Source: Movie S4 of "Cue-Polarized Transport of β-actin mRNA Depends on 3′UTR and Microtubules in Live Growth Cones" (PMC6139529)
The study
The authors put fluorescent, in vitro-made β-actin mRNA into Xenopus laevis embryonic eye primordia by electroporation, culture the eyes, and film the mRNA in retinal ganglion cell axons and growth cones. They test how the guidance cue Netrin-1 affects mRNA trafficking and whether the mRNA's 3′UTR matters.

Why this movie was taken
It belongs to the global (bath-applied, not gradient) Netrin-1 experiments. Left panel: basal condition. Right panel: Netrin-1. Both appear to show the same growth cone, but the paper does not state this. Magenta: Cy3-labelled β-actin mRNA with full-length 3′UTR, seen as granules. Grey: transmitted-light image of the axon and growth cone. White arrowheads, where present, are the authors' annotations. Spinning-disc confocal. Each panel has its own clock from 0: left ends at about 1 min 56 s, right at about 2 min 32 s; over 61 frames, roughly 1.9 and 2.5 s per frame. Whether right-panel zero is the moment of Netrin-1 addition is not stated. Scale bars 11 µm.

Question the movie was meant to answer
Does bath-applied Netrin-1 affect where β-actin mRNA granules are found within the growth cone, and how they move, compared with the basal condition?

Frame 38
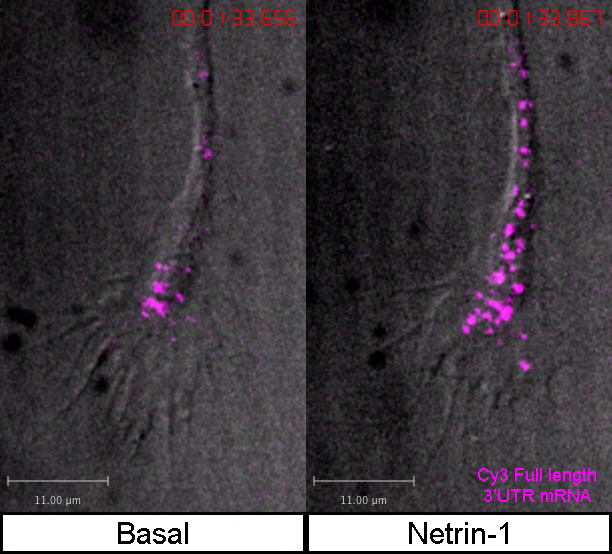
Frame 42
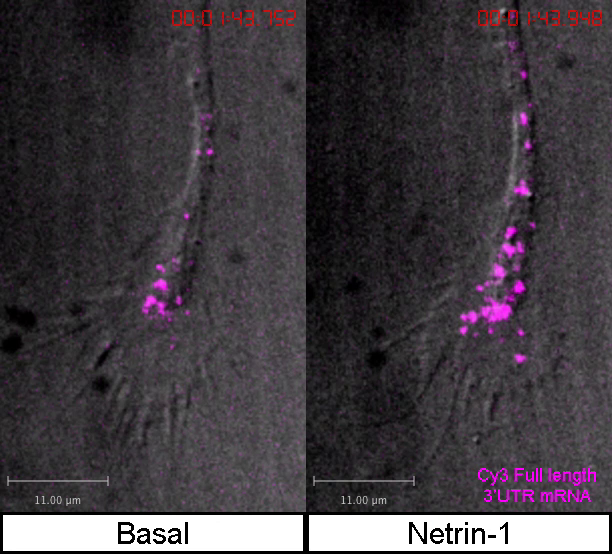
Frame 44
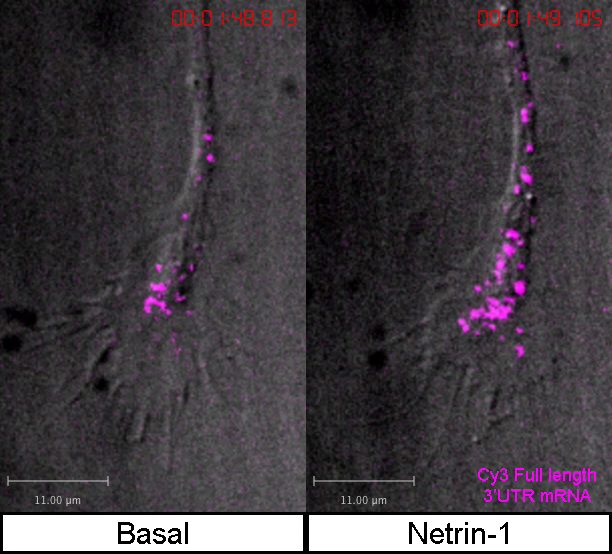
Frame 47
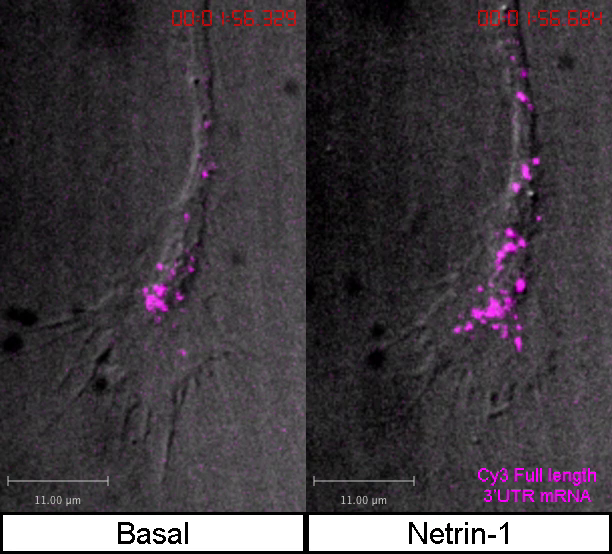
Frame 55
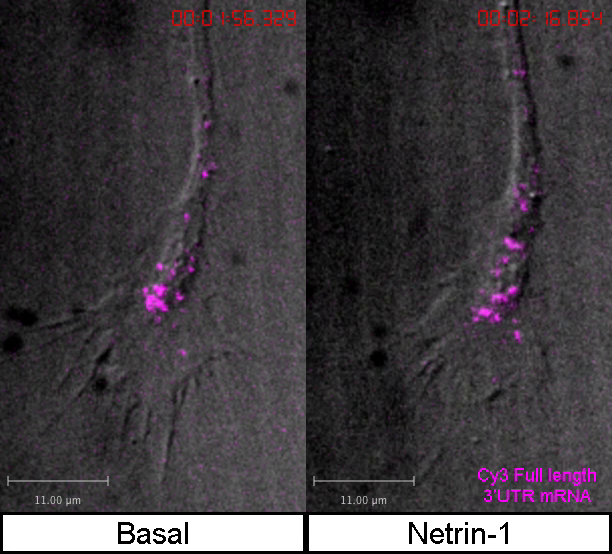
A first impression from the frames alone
Returning peripheral mRNA slows as it nears the central domain and stops short of it, in both conditions. Seen: after its fast outward run, the Netrin-1 clump drifts back about 2.5-3 µm between frames 37 and 47 (roughly 6 µm/min). It then moves only about 0.5 µm over the next 20 s or more, settling beside its inner neighbour just outside the central mass. The inner granule, already close to the centre, drifts more slowly throughout, so the two converge. The basal granule also drifted in at 7-8 µm/min and nearly halted about 2 µm from the cluster. Established: retrograde actin flow is fast in the periphery and falls toward the transition zone. Inference: drift speed may depend on position rather than on granule or cue. mRNA would then ride the flow and be deposited at the transition zone. This would also explain why one granule barely followed its neighbour, which the notes treated as evidence against uniform flow.

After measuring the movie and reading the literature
Some returning messenger RNA granules slow near centre
In one nerve growth cone, five of seven messenger RNA packets followed as they drifted back from the outer zone lost speed on the way, but only one came to a lasting stop outside the central cluster, and what carries them was not tested.

The decisive tests were not possible: actin was not labelled, no drug was applied to the return, and all main tracks come from one growth cone. What follows is a description plus an inference.

β-actin mRNA granules that reach the outer part of this growth cone often drift back. Of 7 returning granules chosen from 15 tracks, 5 slowed on the way in. Only 1, the Netrin-1 clump, came to a lasting stop outside the central cluster. The clump moved at 6.4 µm/min over frames 37-47 and 2.6 over frames 47-57. The change is real, but a smooth curve fits as well as a sharp break, and from frame 48 to 56 it still covered 1.2 µm. It had also sped up first, from 4.8 to 7.4. The basal granule fell from 6.1 to 1.0, then moved again. Two Netrin granules slowed and entered the cluster zone. One held 7 µm/min with no slowing, and the inner granule showed no rise of speed with distance.

Does the actin flow carry them? Texture in the transmitted-light image, with granules masked, moves inward at 6-7 µm/min in the outer lamella and mostly 4-5 further in, in both panels. Four of the 7 granules travelled for a time at that kind of speed. Other measurements disagree: one granule far out moved at only 2.7 where texture moves at 6.1, the stalling clump was slower than the readable texture, and the basal texture read 6.1 again closest to the cluster. The pooled texture method passed a synthetic test but had no off-cell control. So speed is not set by position alone, and the claim that mRNA is deposited at the transition zone by slowing flow is not shown. Docking explains the final slowing as well.

The stage was steady. The cluster itself may have drifted inward in frames 47-57 about as far as the clump, so the late slow movement may be shared.

In Video_6, 4 of 5 filopodial granules drifted rearward; 2 of the 4 slowed in the last third. Two further movies were opened but not tracked.

The paper says granules slow and anchor centrally and move outward on microtubules; Figs 3 and 5 count granules and do not plot the return. Rearward microtubule movement coupled to actin is already reported in Xenopus growth cones. What is left is the same kind of motion in an mRNA cargo, with coupling to flow about 50% likely and untested.

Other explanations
1. Microtubule behaviour (shortening or buckling carrying the granule back) without actin coupling: about 20%. For: the paper puts outward travel on dynamic microtubules; in Video_6 a green track and granules retreat together early on. Against: no microtubule label in this movie, so untested.
2. Motor-driven retrograde run: about 8%. Against: mean retrograde speed in the paper is 0.5 µm/s = 30 µm/min, roughly 5 times faster; slow loaded motors not excluded.
3. Growth-cone contraction or shared cluster movement: about 10% for the whole return, more for the slow final phase (frames 47-57).
4. Artefact for the slowing (stage drift, focus, clump shape change at 46-48): about 5%. Stage drift excluded; shape change makes the break look sharper.
5. Undetermined: about 7%.
Separate question, cause of the final slowing: docking or crowding at the central domain versus slower flow. Undecided. Docking: stalled clump lags the measurable texture and the paper describes anchoring there. Slower flow: f12 and the basal granule slowed 1-2 µm before contact.

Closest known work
Nearest opened: PMC3907036: Xenopus growth cones; microtubules tend to move rearward, most in the periphery, attributed to coupling to F-actin flow, with frequent uncoupling. Same organism and kind of motion; cargo here is mRNA, and coupling is not shown here.
PMC6139529 (opened): the source; granules slow and anchor in the central domain, outward travel on microtubules; inward leg not analysed in the parts read.
PMC6225807 (opened): model paper; cites Aplysia microtubules moving back at actin's rate. No mRNA.
PMC3281045 (opened): Aplysia retrograde flow and transition-zone buckling. No mRNA.
PMC5563073 (opened): keyword search for actin flow, no match; RNA docking in axon arbors.
PMC5428787, PMC9804286: abstracts only.
LEFT AS NEW: only a description of the speed of β-actin mRNA granules returning from the periphery, 7 tracks in one growth cone.

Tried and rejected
Stage drift as cause. Short-window texture correlation: weak, inconsistent, and its off-cell control gave positive maxima at near-zero correlation; replaced by whole-movie pooling with synthetic check and masking, for which the off-cell control was not repeated. Unmasked texture suggested a fall to 3.5 µm/min at the cluster; masking removed that support. Sharp breakpoint: not better than a smooth curve. Strict position law: against f7, f34, f53, the clump's speeding up and the basal restart. Single cluster granule as reference: tracker wandered. Consistent slowing towards the base in Video_6: 2 of 4. Video_6 pixel size came from a bar detection running to the image edge, so speeds may be about 8% low. Corrected from my first version: 65% lowered to 50%; track f53 and the basal innermost band added; number of searches is eight.

